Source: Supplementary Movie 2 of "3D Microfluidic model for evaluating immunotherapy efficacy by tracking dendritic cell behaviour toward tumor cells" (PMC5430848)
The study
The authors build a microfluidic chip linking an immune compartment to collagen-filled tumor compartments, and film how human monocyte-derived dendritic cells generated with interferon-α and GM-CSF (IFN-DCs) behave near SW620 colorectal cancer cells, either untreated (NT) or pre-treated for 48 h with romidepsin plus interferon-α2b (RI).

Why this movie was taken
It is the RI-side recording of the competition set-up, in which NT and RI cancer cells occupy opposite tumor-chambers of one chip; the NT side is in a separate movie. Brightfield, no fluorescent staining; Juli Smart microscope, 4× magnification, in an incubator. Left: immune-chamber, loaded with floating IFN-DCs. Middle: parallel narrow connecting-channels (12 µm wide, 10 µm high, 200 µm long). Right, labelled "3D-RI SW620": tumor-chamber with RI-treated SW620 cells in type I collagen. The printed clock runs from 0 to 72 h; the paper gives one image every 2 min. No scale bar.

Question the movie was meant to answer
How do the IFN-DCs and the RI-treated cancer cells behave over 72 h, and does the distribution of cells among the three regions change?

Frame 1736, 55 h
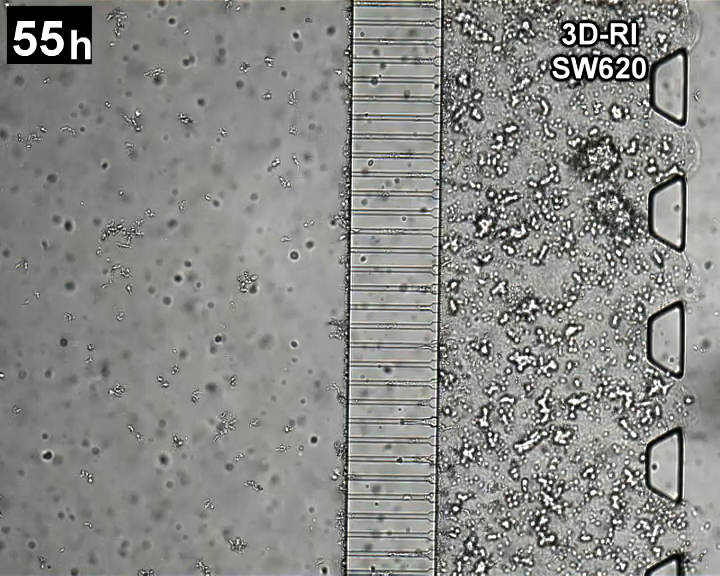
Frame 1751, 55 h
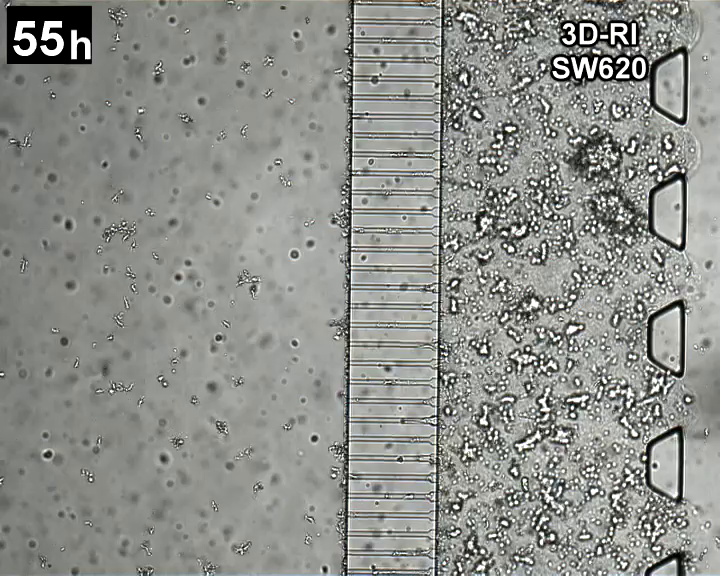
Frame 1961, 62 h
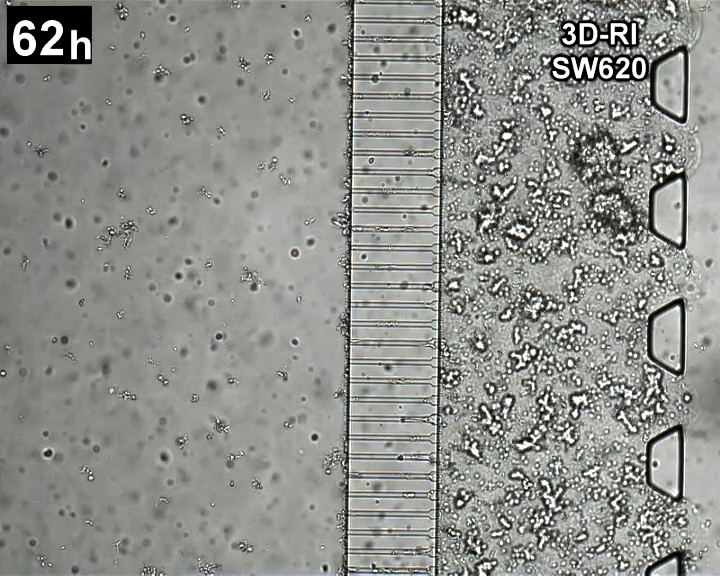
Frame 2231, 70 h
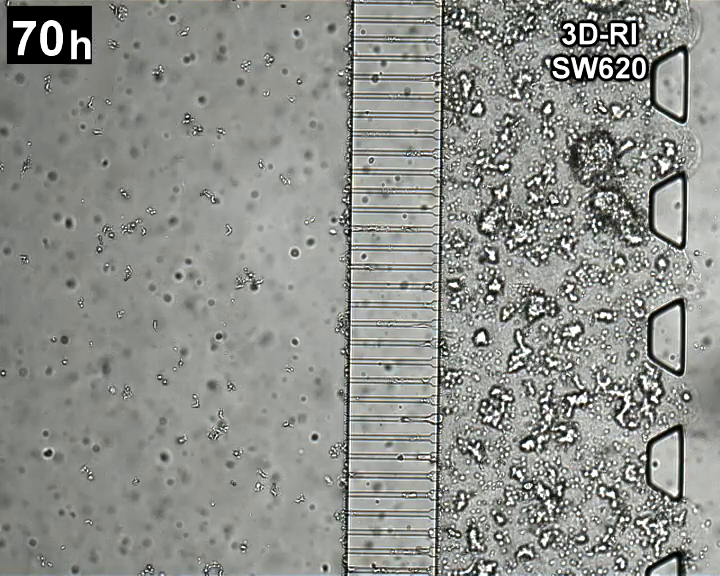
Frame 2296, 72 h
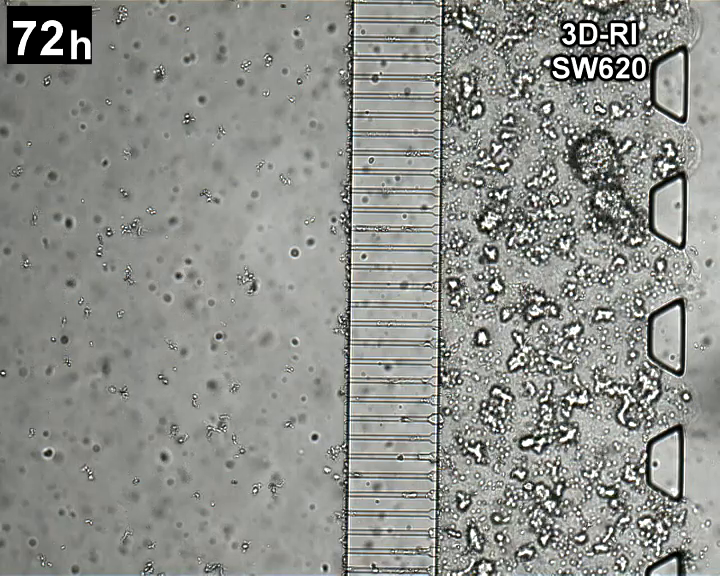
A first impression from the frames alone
One compact SW620 island breaks into a field of small round bodies while its neighbours compact. Seen: around 64 h this group is a compact bright body. From 66 h it spreads into a wide patch of separate small round bodies, and it stays spread to 72 h. Over the same hours a neighbour midway down the gel draws into a slim chain and others tighten, so a focus change across the gel is a poor explanation. Inference: this is the best local candidate in the movie for cohesion loss, cell death or DC-driven dispersal. Late detachment after romidepsin/interferon treatment without any DC is equally possible.

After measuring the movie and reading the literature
A tumour-cell clump loosens but does not scatter
Late in one film, one tight clump of drug-treated bowel-cancer cells loosens over about 40 minutes into separately visible cell-sized bodies, but it stays in place and partly re-tightens; the cause is untested, and some clumps of untreated cells loosen too.

The first reader saw a compact SW620 island break into a wide field of small round bodies after 64 h and proposed cohesion loss, cell death or dispersal by dendritic cells. The tests that would decide the cause - a z-stack, a death marker, labelled dendritic cells, a treated gel without them - cannot be run here. The cause is untested.

The loosening itself is seen, in one island of one recording. The island at about (520,231) is solid and dark-rimmed at frame 2033 and opens between 2045 and 2065. Its largest connected bright area falls from 105 to 39 px, and local motion rises at that moment. No jump or duplicated frame occurs here, and the sharpness of channels, posts, nearby single cells and whole gel stays level.

The 'wide field' is overstated. The ring around the island held 26-31 bright spots before and after; core spots rose only from about 9 to 11-13. Textured area grew 17% by 72 h, the most of 15 islands but close to the next at 15%. The island had loosened and re-tightened earlier (78, 41, 105 px), and after the event regained about 60 px before declining again. The bodies have the spot width of single SW620 cells (2.5 px, a coarse measure), which argues against sub-cellular fragments but does not prove that they are alive.

The control is mixed. From frame 2033, 2 of 15 treated and 5 of 79 untreated islands lose over 40% of their solid area (Fisher p=0.31), and one viewed untreated island plainly loosens. But summed over five overlapping windows the counts are 6 of 32 treated and 15 of 293 untreated, and treated islands keep less solid area on median. These are repeated looks at the same islands in one chip, treated islands are smaller, and some calls are reshaping; a drug effect on cohesion is neither shown nor excluded.

Ordinary rearrangement in a loosely joined aggregate is the best reading, at about 57%. Drug-weakened adhesion, a local height change and an unseen dendritic-cell visit remain.

The parts of the source paper read do not mention this; its tracking treats cancer cells as nearly still. It reports apoptosis after treatment and shows rounder, looser treated cells at 48 h. Opening of SW620 spheroids in collagen and reshaping of cancer-cell clusters in 3D are already published. A single event with a mixed control deserves a low score.

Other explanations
1. Late loss of adhesion or death from romidepsin/interferon, about 17%. For: the RI excess in summed counts; about 40% apoptotic cells after treatment (Fig. 1b); RI cells rounder and looser than NT in one field each (Fig. 7a). Against: no sub-cellular debris resolved, partial re-tightening, no significant difference in the matched window. Needs a death marker and RI gels without DCs: not available.
2. Local change of height or tilt in a 150 µm deep gel, about 15%. For: single focal plane. Against: nearby bodies stay sharp; local motion rises at onset. Needs a z-stack: not available.
3. Dendritic-cell-driven opening, about 7%. For: DCs enter the RI gel more (Fig. 4b); local motion rises. Against: no identifiable DC seen entering; a NT island also loosens. Kept frames are about 7.5 min apart, so a brief visit could be missed.
4. Compression or splice artefact, about 4%. Against: gradual over several frames, no jump or duplicate.

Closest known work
Nearest: PMC4673294 (passages read), time-lapse of HCT116 and SW620 spheroids in collagen I, with single cells or small groups leaving. Same: cell line, gel, clumps opening. Differs: true outward migration, no drug pre-treatment, no DCs. What is left as new: only a single, partly reversible loosening with little spread in an RI gel.
PMC10483614 (passages read): cancer-cell clusters in 3D merge, reshape and compact; other lines highlighted, days to weeks, mostly joining.
PMC5041985 (passages read): same group's romidepsin/interferon work on SW620; no cluster imaging in the passages read.
PMC5304230 (abstract opening only): acid pH and cell-contact loosening in melanoma spheroids in collagen.
PMC5430848: source paper (opened).

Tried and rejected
A dark-rimmed-patch outline jumped between about 800 and 4,600 px by merging with neighbours and was discarded. A fixed-threshold area in a wide box mixed the island with surrounding cells; a connected area centred on the island replaced it. Event calls include reshaping and splitting: four of five NT calls from frame 2033 were viewed, with clear loosening at (105,236) and mostly reshaping elsewhere; the second RI call, (548,496), is mostly a chain separating. Counts are therefore upper limits in both gels. One motion run failed for memory and was redone. DC entry could not be tracked at the kept interval. My earlier claim that loosening is 'not special to treated cells' was narrowed, because the summed counts go against it.

